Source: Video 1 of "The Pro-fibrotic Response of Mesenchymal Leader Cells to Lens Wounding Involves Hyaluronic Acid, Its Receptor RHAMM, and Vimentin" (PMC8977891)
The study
The authors perform mock cataract surgery on lenses from embryonic day 15 chick embryos, removing the fiber cells and leaving the lens epithelium, with a subpopulation of mesenchymal cells, on its basement membrane capsule. Cuts let the explant be flattened on the culture dish. They test what hyaluronic acid, a matrix sugar polymer, does after this wounding, using 4-MU, an inhibitor of its synthesis.

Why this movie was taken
It is the control of a pair. This explant received only the vehicle, DMSO; the companion movie shows 4-MU at 400 µM. Treatment began on day 1 after wounding. The single panel is a transmitted-light time-lapse with phase-contrast appearance, without fluorescent markers. It views the ExtraCapsular Zone, the culture surface next to the explant, for 24 h from day 1 to day 2. There are 145 frames, about 10 min apart if evenly spaced. No clock or scale bar is visible in the frames supplied.

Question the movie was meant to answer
How do the cells at the explant's edge behave over this day without the inhibitor, as a baseline for comparison with 4-MU?

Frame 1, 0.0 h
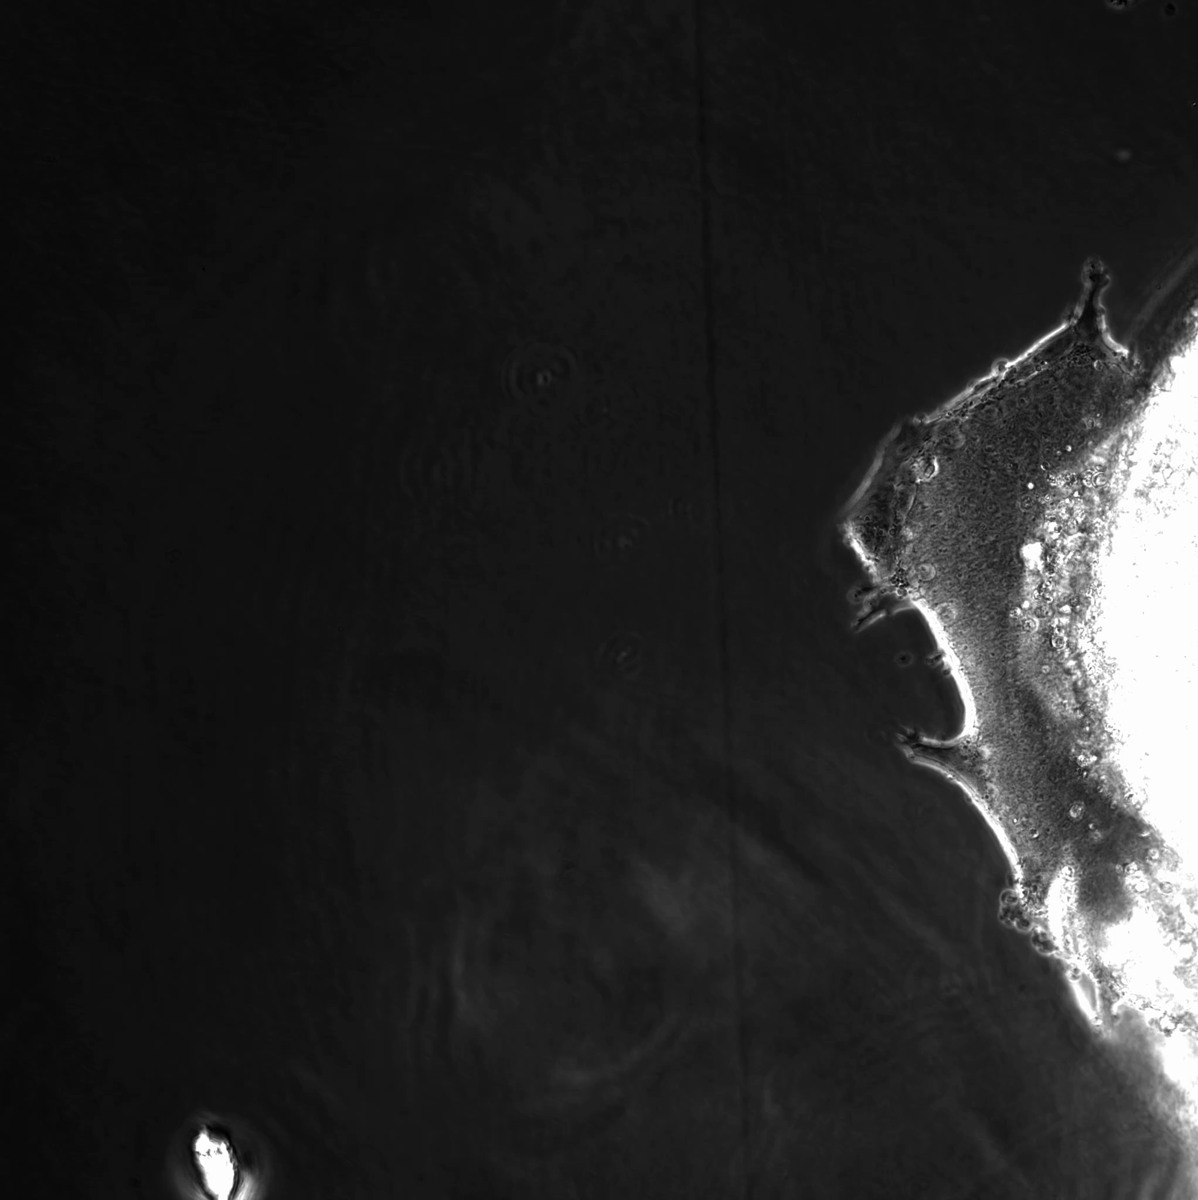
The lens epithelium is one day into its response to losing the fiber cells, and its cut edge is only beginning to colonise the culture surface. In the intact lens this epithelium is a quiet monolayer held by cell-cell junctions on its basement membrane capsule. From other work with this model, injury activates both the epithelium and its resident mesenchymal cells; the latter move to the wound edge, can lead migration, and on rigid substrates can become contractile myofibroblasts, as in the fibrotic form of posterior capsule opacification after cataract surgery. Hyaluronan could influence this through a hydrated matrix and receptors such as CD44 and RHAMM. With DMSO only, its synthesis is not inhibited here, so this explant gives the baseline for movement.

At this moment a thin, finely granular sheet borders the thick explant, while the surface beyond is almost free of cells. The sheet's margin bows inward between a few pointed, process-bearing projections, probably because tension pulls it taut between adhesive anchor points. Cells at these tips are candidate leaders, but without markers their mesenchymal identity is a guess, and one frame cannot show whether they are advancing. Rounded bodies along the margin may be loosely attached or dying cells left from surgery.

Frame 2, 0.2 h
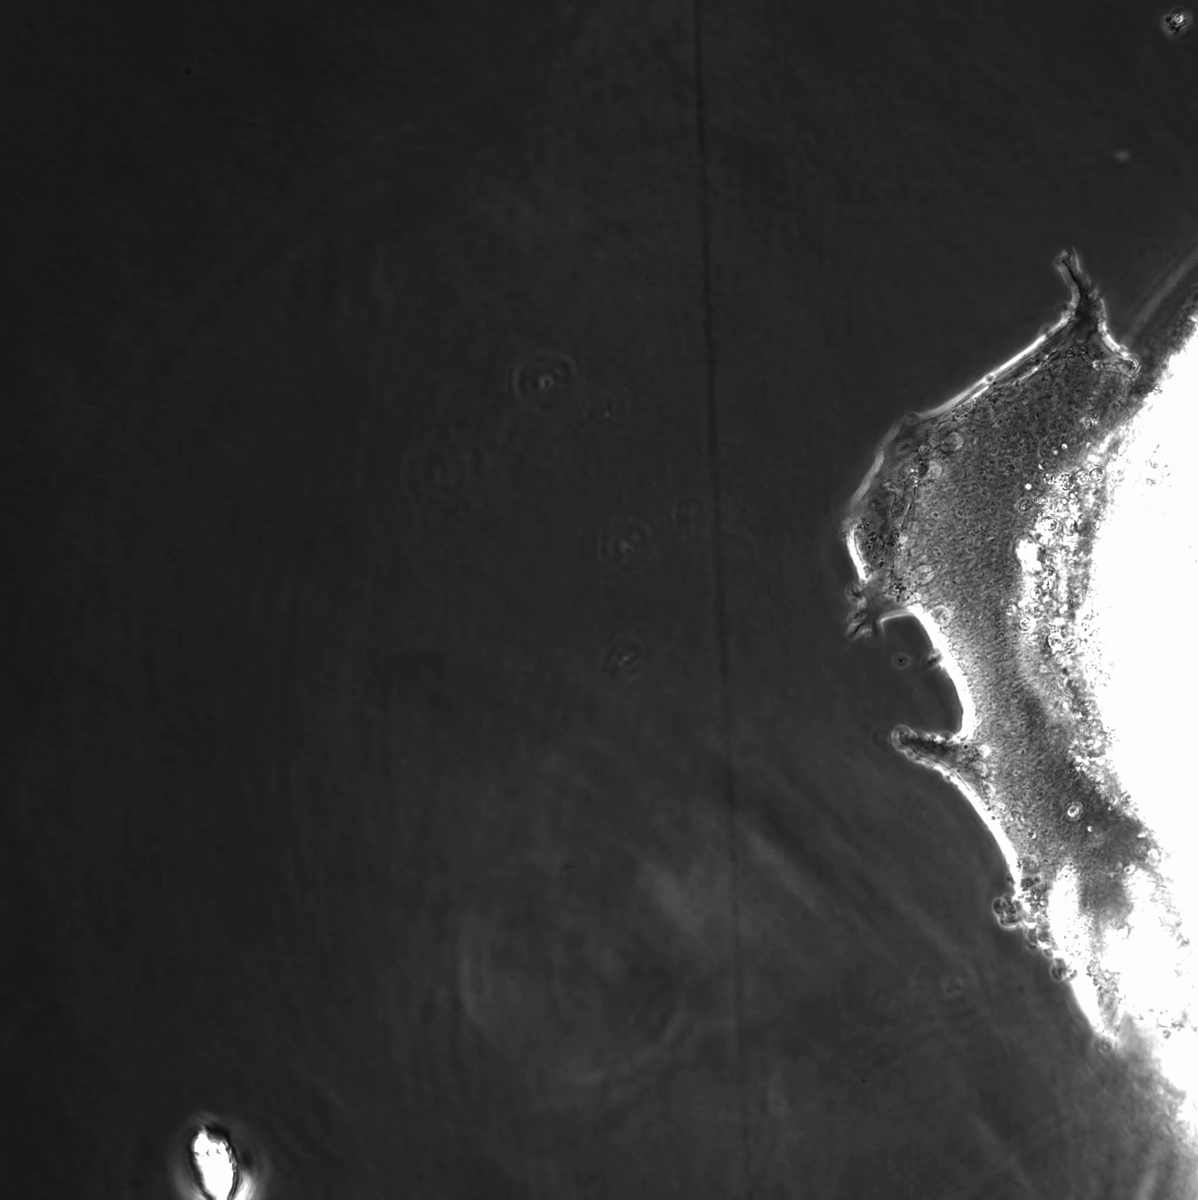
The cells at the projection tips are already remodelling within about ten minutes, while the sheet behind them has not clearly advanced. The cell or cells at the upper projection have swung their outer process away from the explant and now end in a small fork, although the base stays put. At the lower spike, the thin, splayed tip has become thicker and blunter, perhaps as a cell body moved into it or the process partly retracted; a slight focus change makes its fine shape less certain.

Changes this fast suit actin-driven protrusion and turnover of young adhesions, with cells probing the bare surface before committing to a direction. The curved margins between projections keep their form, so the tension and adhesion proposed earlier are probably still near balance. Because the upper tip moved without the margin relaxing, the load there is more likely held near the projection's base than at its tip.

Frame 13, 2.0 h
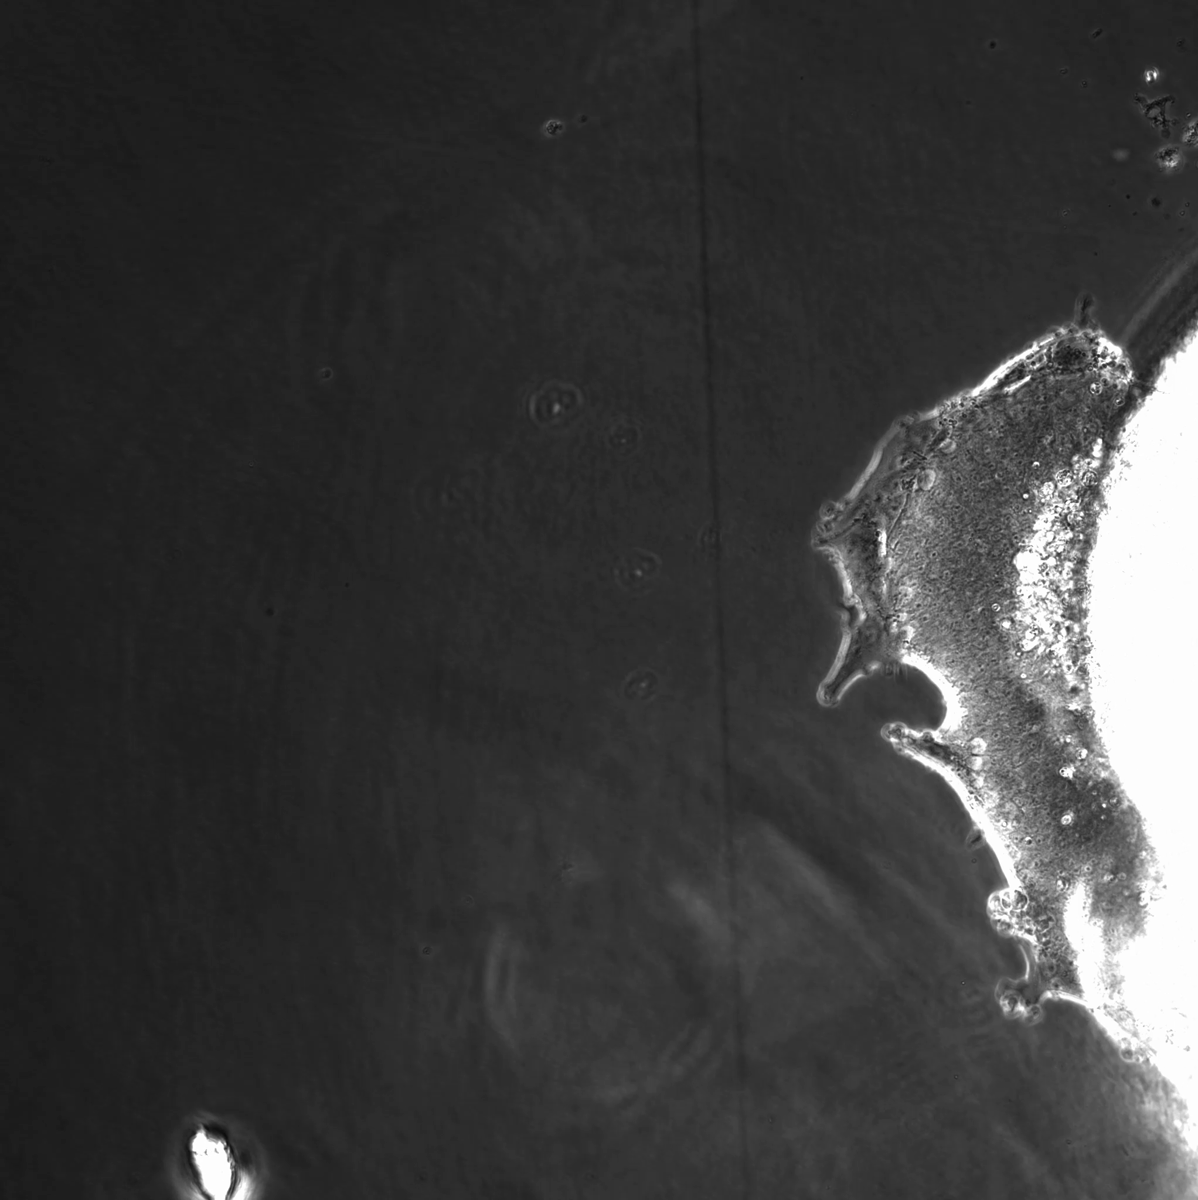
The wound edge is now extending selectively: cells at some anchor points advance while others let go. At the outermost bulge, one corner has grown steadily into a tapered projection toward the neighbouring spike, and a second corner has pushed out above it. A thin margin curves inward between them, so these leading cells probably adhere at their tips and spread the sheet under tension. The bay beside the neighbouring spike has narrowed as its margin filled in, by crawling or actin-cable contraction, while the spike's tip barely moved.

The uppermost projection folded back, re-extended, then collapsed into the margin by about 1 h; only a short process has reappeared. Its adhesions probably failed to mature. The adjoining margin did not recoil much, supporting the idea that this tip carried little load.

Some rounded bodies lower down now sit at the ends of a newly curved margin, so my earlier suggestion of loose or dying cells looks less likely for these; they may be attached, motile edge cells.

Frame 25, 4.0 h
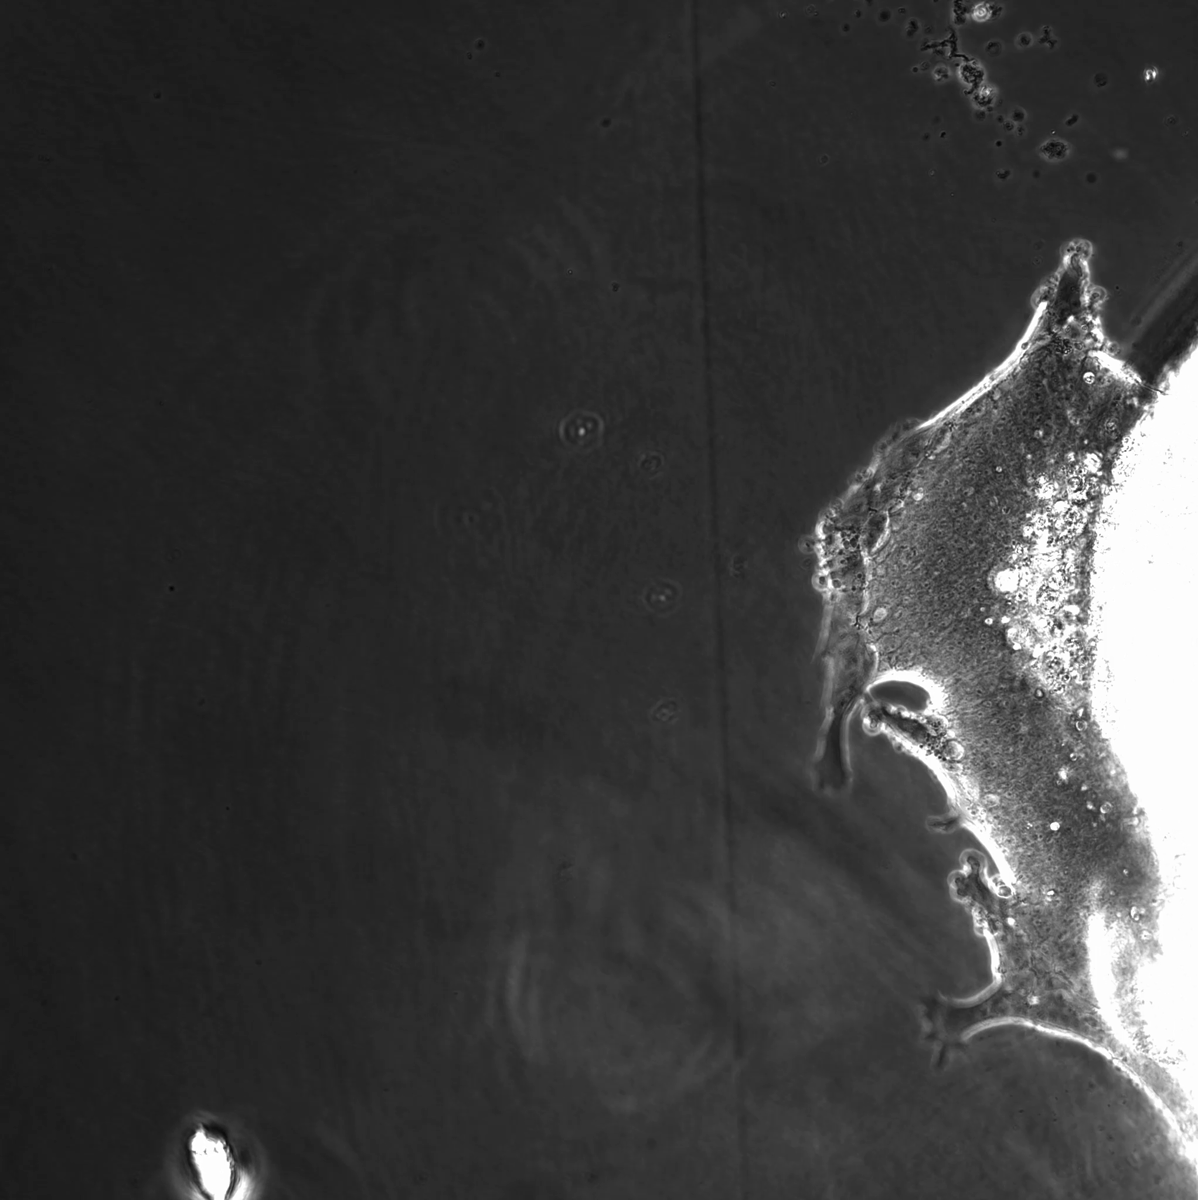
The sheet is now advancing from several anchor points at once, and protrusions that earlier failed are lasting. The uppermost projection, which had collapsed by 1 h, has regrown from the same region into a broad cone. Its flanking margin has become a smooth inward curve, so this time its adhesions probably hold and bear load, perhaps because cell bodies followed the first process.

The leading cells at the lower corner of the outer bulge fork at about 3.3 h, then elongate fastest toward the end, passing the neighbouring spike. The spike's tip now meets or nearly meets the bulge's base, almost enclosing the bay. Contact could let the cells form junctions and bridge the gap, but overlap without adhesion is also possible.

Farther down, one rounded edge cell puts out a process from about 2.7 h, and the lowest cluster spreads into a branched foot. This strengthens the reading that many of these bodies are living, motile cells; their type remains unknown.

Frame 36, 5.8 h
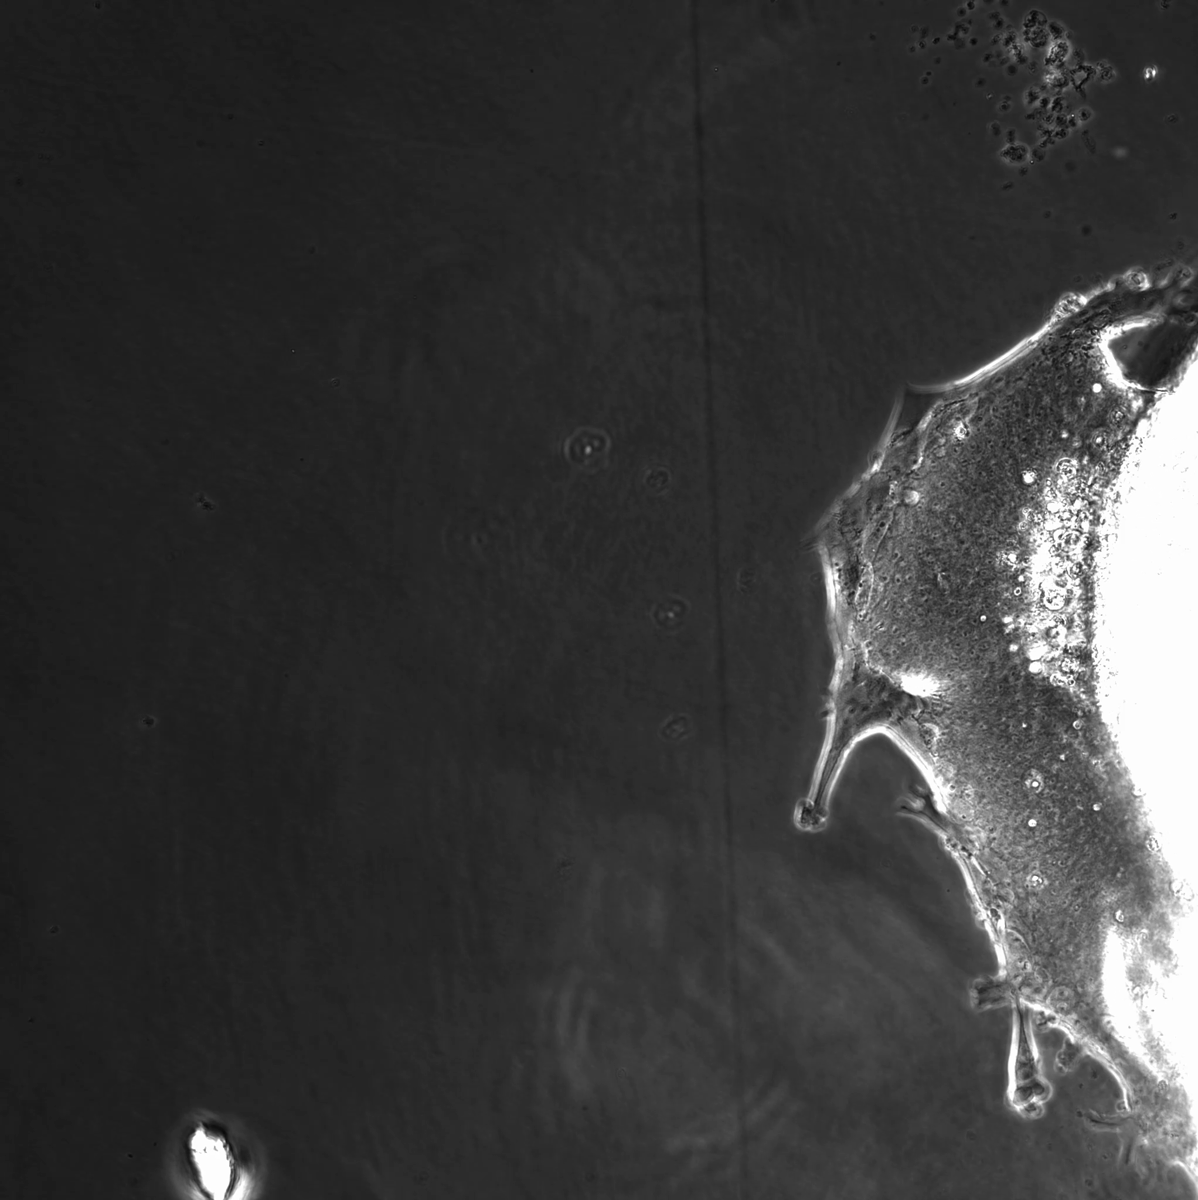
The contact between the bulge and the neighbouring spike has become a real bridge: cells close around the bay by about 4.3 h, and the enclosed gap shrinks steadily to a bright slit by the end. This favours adhesion over the mere overlap I left open. Closure could come from an actin purse string or from inward crawling.

Bridging may be starting again at the uppermost cone, whose cells arch sideways toward the explant from about 5.2 h and enclose much of another opening. On the outer bulge, rounded cells have flattened into a thin web stretched between two corners, so the leading edge is spreading there.

Elsewhere adhesion is failing. The bulge's long projection thins and stops advancing, and its splayed tip rounds into a knob from about 5.3 h. The lowest foot elongates and splays widely at its tip by 5.7 h, but within the next ten minutes its stem pinches to a thin, knobbed stalk and the arcs on either side spring back to the margin. Such recoil suggests that the stem was carrying load and that its cells' links to the sheet are giving way before the grip at the tip does. A separate short process grows out beside its base from about 5.3 h.

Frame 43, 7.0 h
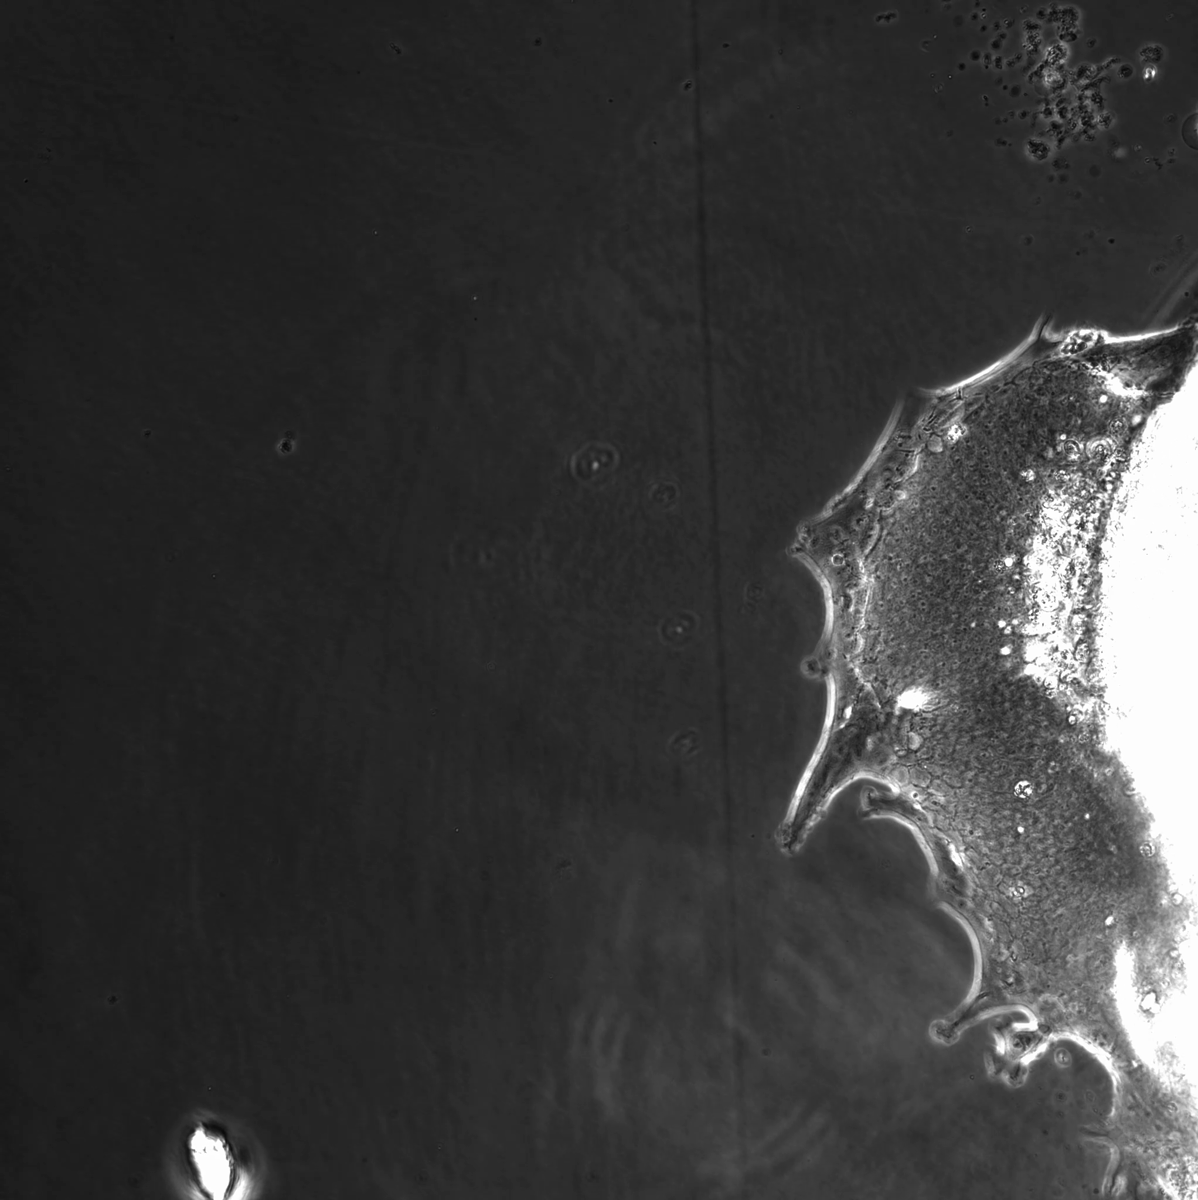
The edge cells are trading long, fragile stalks for many closely spaced anchors. The lowest knobbed stalk snaps by 6.0 h, leaving its tip cell or cells as a rounded island. The island moves back toward the sheet and touches the margin again by 6.5 h; whether junctions have re-formed is unclear. The short process that grew beside it elongates, and a new anchor forms midway along the margin by 6.3 h, so the formerly straight edge is drawn into arcs, as expected of a contractile rim held at discrete adhesions. Two smaller points also appear on the outer bulge.

The bulge's long projection had only paused: its tip splays again around 6.2-6.3 h and creeps outward while its base broadens, and the bay beside it partly fills in.

The uppermost opening nearly closes as its outer cell strand pulls inward, which looks more like contraction or lost anchorage than advance. A fresh spur on the margin beside it, from about 6.3 h, takes over as the uppermost anchor. Behind the edge, polygonal cell outlines are clearer, suggesting followers remain epithelial and are flattening, although focus may contribute.

